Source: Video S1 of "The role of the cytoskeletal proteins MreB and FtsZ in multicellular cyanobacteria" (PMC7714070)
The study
The authors examine the bacterial cytoskeletal proteins MreB (actin-like, linked to cell shape) and FtsZ (tubulin-like, linked to cell division) in cyanobacteria with different body plans: Fischerella muscicola, Chlorogloeopsis fritschii and Anabaena. They use fluorescent fusions, cell wall labelling, immunofluorescence and interaction assays.

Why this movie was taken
It belongs to a side test of the GFP-MreB fusions in a different host. The cells are living Escherichia coli, not cyanobacteria, carrying gfp-mreB from F. muscicola under its own mreB promoter; the E. coli strain used for imaging is not stated. Green is GFP fused to MreB, so it reports where the fusion protein is. There is one panel, showing fluorescence only. Cells were grown overnight at 37 °C and imaged the next day by epifluorescence microscopy. The file has 15 frames; the frame interval is not given and no clock is printed. Scale bar 2 µm.

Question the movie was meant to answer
How is GFP-MreB from F. muscicola distributed inside E. coli cells, and does its distribution change over time or stay the same?

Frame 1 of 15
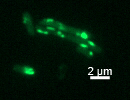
These are living E. coli rods expressing a foreign cytoskeletal protein, GFP-MreB from F. muscicola, from its own promoter. MreB is an actin-like ATPase. In E. coli and other rod-shaped bacteria, the native protein forms short filaments on the inner face of the membrane that orient the wall-building machinery and help maintain rod width, and wall synthesis carries these filaments around the circumference over seconds to minutes. E. coli presumably still has its own MreB, so the experiment asks whether the cyanobacterial fusion assembles in this host and whether those assemblies move, exchange subunits or stay put.

At the start, the fusion is partly assembled. In the curved group of adjoining cells it sits in discrete foci and short rods, up to about 1 µm long and mostly aligned with the long axis rather than forming hoops, over a weaker diffuse pool that is probably unassembled protein. One much brighter clump could be a filament bundle or an aggregate; N-terminal fluorescent fusions of E. coli MreB are known to form artefactual structures. A separate cell concentrates the protein toward one end, while others are dim and mostly diffuse, so fusion level or assembly varies between cells. Whether these structures are dynamic cannot be judged yet.

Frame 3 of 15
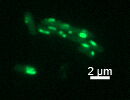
GFP-MreB assemblies now show two behaviours: most hold their place, while several in the curved group are mobile, and these appear to lie in a single long cell along its upper edge, where a dim gap in the diffuse pool separates it from the cell below. Allowing for a slight common drift of all cells, the short rods and foci along the lower side and far end stay fixed, as do the upper rod near the long cell's other end and the polar accumulation in the separate cell. By contrast, the brightest clump shifts about 0.3 µm back along the long axis, its small neighbouring focus disappears, and another focus emerges roughly 1 µm further back, hazy at first and then sharp. A patch of haze nearby also spreads and then becomes more compact.

Size alone cannot explain the fixed structures, because the largest clump in the group moves while smaller rods and foci do not; membrane anchoring or local confinement is more likely, and the long cell's interior may also differ from its neighbours'. The mobile ones may be untethered clusters or aggregates drifting through the cytoplasm and in and out of focus; local disassembly and reassembly would look similar. Nothing resembles coordinated circumferential motion. Without the frame interval, speeds cannot be calculated.

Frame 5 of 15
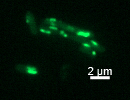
The mobile GFP-MreB assemblies keep rearranging while the fixed ones hold their place. The brightest clump first rounds up slightly further back, then appears as a two-lobed bar about 1.3 µm long, nearly twice its earlier length, lying along the cell axis. One lobe sits where the clump has just been and the other about 0.4 µm further toward the far end of the group, so a single clump jumping along the cell during the exposure could produce the bar. Two clusters sliding apart or lining up end to end, or a loose bundle tilting and settling flat in a narrow cell, would look the same. Rapid polymerisation is possible but less likely, because no comparably large source of protein is seen to empty, though the clump is too bright to measure its total signal.

Nearby, the small focus that had just sharpened blurs and vanishes, the hazy patch breaks up and a dimmer one lies further along, and a faint spot appears between two rods at the other end. These changes fit small clusters drifting through focus, or local disassembly. Apart from the common drift, the short rods, the paired foci and the polar accumulation barely change, supporting stable anchoring or confinement.

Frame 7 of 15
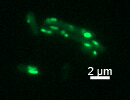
The long GFP-MreB bar proves to be a transient arrangement: it resolves into a compact, bright body about 0.75 µm long, with a much dimmer patch beside it that shrinks to a small, faint shoulder. The bright body stays where the far lobe of the bar was, while the near lobe loses most of its signal. This weakens the idea of a single stiff bundle settling flat or of rapid polymerisation. One clump that had jumped about 0.4 µm toward the far end and stayed there would explain both the bar and the emptied near lobe, with a smaller neighbour left behind. Two clusters that had briefly lined up, one of which then moved partly out of focus, remain an equal fit, and disassembly of the near lobe remains possible.

At the other end of the group, the faint spot between the two rods disappears as dim signal gathers beneath the upper rod and then beyond its tip, as if one small cluster were wandering past. The mid-group haze condenses into a weak focus. The other rods, paired foci and polar accumulation again move only with the common drift, so mobility remains confined to a subset of assemblies, possibly those not tethered to the membrane.

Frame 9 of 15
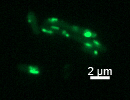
The mobile GFP-MreB clusters keep shuffling around the largest body without being visibly absorbed into it. The faint focus on its near side disappears as the body briefly looks larger and tilted, and a small, sharp focus shows on its far side. The body then rounds up, with dim signal against its upper edge and a blurred patch where the focus was. One small cluster may have slipped past, or separate clusters may be moving through focus; the body's brightness would hide anything crossing it. Its changing outline fits a loose aggregate turning over, or such overlap, better than steady filament growth.

The mid-group cluster smears out, then gathers about 0.35 µm closer to this body, after allowing for drift. The haze beside the upper rod fades and returns tight against it, again like a small cluster wandering near a fixed one. The remaining rods, paired foci and polar accumulation still hold position, as expected if they are tethered or confined, although the movie does not report what holds them.

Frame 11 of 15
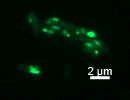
The mobile GFP-MreB clusters shift again, apparently in opposite directions along the cell. Relative to the common drift, the largest body moves a little over 0.2 µm toward the far end of the group, its leading edge reaching the spot where a blurred patch lay. That patch is no longer distinguishable; it may have merged, been hidden by the brighter body or left focus. The dim cluster against the body's upper edge seems to separate backward by nearly 0.5 µm, while the mid-group cluster smears into faint haze before a sharp focus appears nearby, probably the same cluster refocused, although local reassembly is possible.

Opposed, lengthwise steps fit random cytoplasmic wandering better than flow sweeping everything along or circumferential movement coupled to wall synthesis. Near the upper rod, the wandering haze leaves the rod's end and lies below and beyond it, while the rod stays put, supporting a separate cluster. The other rods, paired foci and polar accumulation remain fixed.

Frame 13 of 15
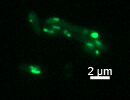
The largest GFP-MreB body keeps moving and turning over as a unit while its small neighbours scatter or blur. It first tilts obliquely across the cell, then becomes compact and nearly round about 0.3 µm further toward the far end of the group, after allowing for drift. This fits a loose, untethered aggregate tumbling in the cytoplasm, although overlapping clusters could look similar. Two successive advances the same way need not mean transport, since the body moved backward earlier.

The sharp mid-group focus vanishes and the dim cluster behind the body smears, then fades to a weak patch, probably by leaving focus; disassembly remains possible. Near the upper rod, the haze condenses into a focus between the two rods, then returns to a diffuse patch beside the upper rod's end. This reversal supports a wandering cluster rather than stepwise filament growth. The fixed rods, paired foci and polar accumulation still move only with the common drift.

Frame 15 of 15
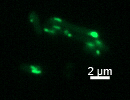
The largest GFP-MreB body stops advancing and turns back, which argues against directed transport. It stretches backward toward the weak patch behind it, which disappears as a separate signal, then becomes compact and oblique again with only a faint shoulder on that side. Its net shift, after allowing for drift, is only about 0.1 µm. The patch probably met or passed the aggregate, but tumbling, with the patch leaving focus, could look the same; lasting fusion is not shown.

The haze beside the upper rod also fades, and the rod ends slightly longer and sharper at its opposite tip. The wandering cluster may now overlap it, although a slight tilt or subunit addition is possible. The other rods, paired foci and polar accumulation stay in place.

Across the movie, the cyanobacterial fusion therefore forms both stable structures, probably tethered or confined, and a mobile subset that wanders, apparently within one long cell, without visible circumferential motion. The diffuse pool has also dimmed by roughly half and the fixed assemblies unevenly, some by over a third and others hardly at all; bleaching and small focus or tilt changes probably explain this, though loss or exchange of subunits is not excluded. Whether either class is functional MreB filament or fusion-induced aggregate remains unresolved.

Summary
E. coli cells carrying F. muscicola GFP-MreB assemble it into foci, short rods and larger clusters over a dim, diffuse pool. Native MreB filaments in E. coli lie under the membrane and move around the circumference with wall synthesis (PMC7719821); no such movement appears here, though widefield imaging of crowded, bright assemblies could miss it. No frame interval is given, so times are frame numbers.

From frame 1, most rods and foci in the curved group, and the polar accumulation in a separate cell, hold position apart from a common drift, probably because they are tethered or confined. A mobile subset wanders, apparently within the one long cell along the group's upper edge. Its brightest body forms a two-lobed 1.3 µm bar at frame 5, perhaps one clump caught jumping along the cell, is compact again by frame 7, rounds up by frame 9, moves toward the group's far end by frames 11–13, then turns back by frame 15. Smaller clusters appear, blur and vanish around it, and another wanders near the upper rod. Untethered aggregates drifting and tumbling through focus explain this best, though local assembly and disassembly remain possible. The diffuse signal falls by roughly half, probably through bleaching.

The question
The movie answers this partly. GFP-MreB is unevenly distributed: discrete foci and mostly lengthwise short rods in the curved group, a concentration toward one end in a separate cell, and mainly diffuse signal in dim cells (frame 1). Much of this pattern persists to frame 15, but not all of it. The largest body and its small neighbours change place and shape, clearly between frames 1, 5, 9, 11 and 15. So the distribution is mostly stable with a mobile minority. The companion movie of the C. fritschii fusion in E. coli (Video S2) shows the same mixture, with one bright body moving about 1 µm while other large foci stay put. The movie cannot give speeds, separate movement from focus changes or subunit turnover, show whether stable structures exchange subunits, or establish that any assembly is functional.

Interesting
1. Fixed and mobile assemblies coexist in the group, but nearly all the movement seems to belong to one long cell, whose only fixed structure is the upper rod. Size does not separate them, since the largest body moves and small foci do not. Membrane tethering may do so; alternatively, the mobile ones may be aggregates, which in E. coli diffuse passively and are hindered by the nucleoid (PMC3636022), or that cell's interior may differ. I am confident of the two behaviours, less of the cell boundary and not of the cause. Timed TIRF with membrane and DNA dyes, z-stacks and FRAP would test location and exchange; mutating a predicted membrane-binding region would test tethering.

2. Most elongated assemblies lie lengthwise, unlike the circumferential alignment of native E. coli MreB. Poor engagement with the host's wall machinery or GFP-induced bundling could explain this. Orientation is fairly clear, the explanation speculative. Compare an internal (sandwich) fusion, immunolabel untagged protein, co-image labelled host MreB and examine cells by cryo-electron tomography.

3. One cell concentrates its signal toward one end, where an angled pair of bars becomes clearer by frame 15, while others stay mostly diffuse. The gap between the bars dims by about half, as the diffuse pool does, while the bars largely keep their signal, so fading background could sharpen them without rearrangement. Polar aggregate deposition and uneven expression could explain the pattern. Confidence is moderate for the pattern and low for its cause. Co-label the aggregate marker IbpA, follow pole age through divisions and vary expression.

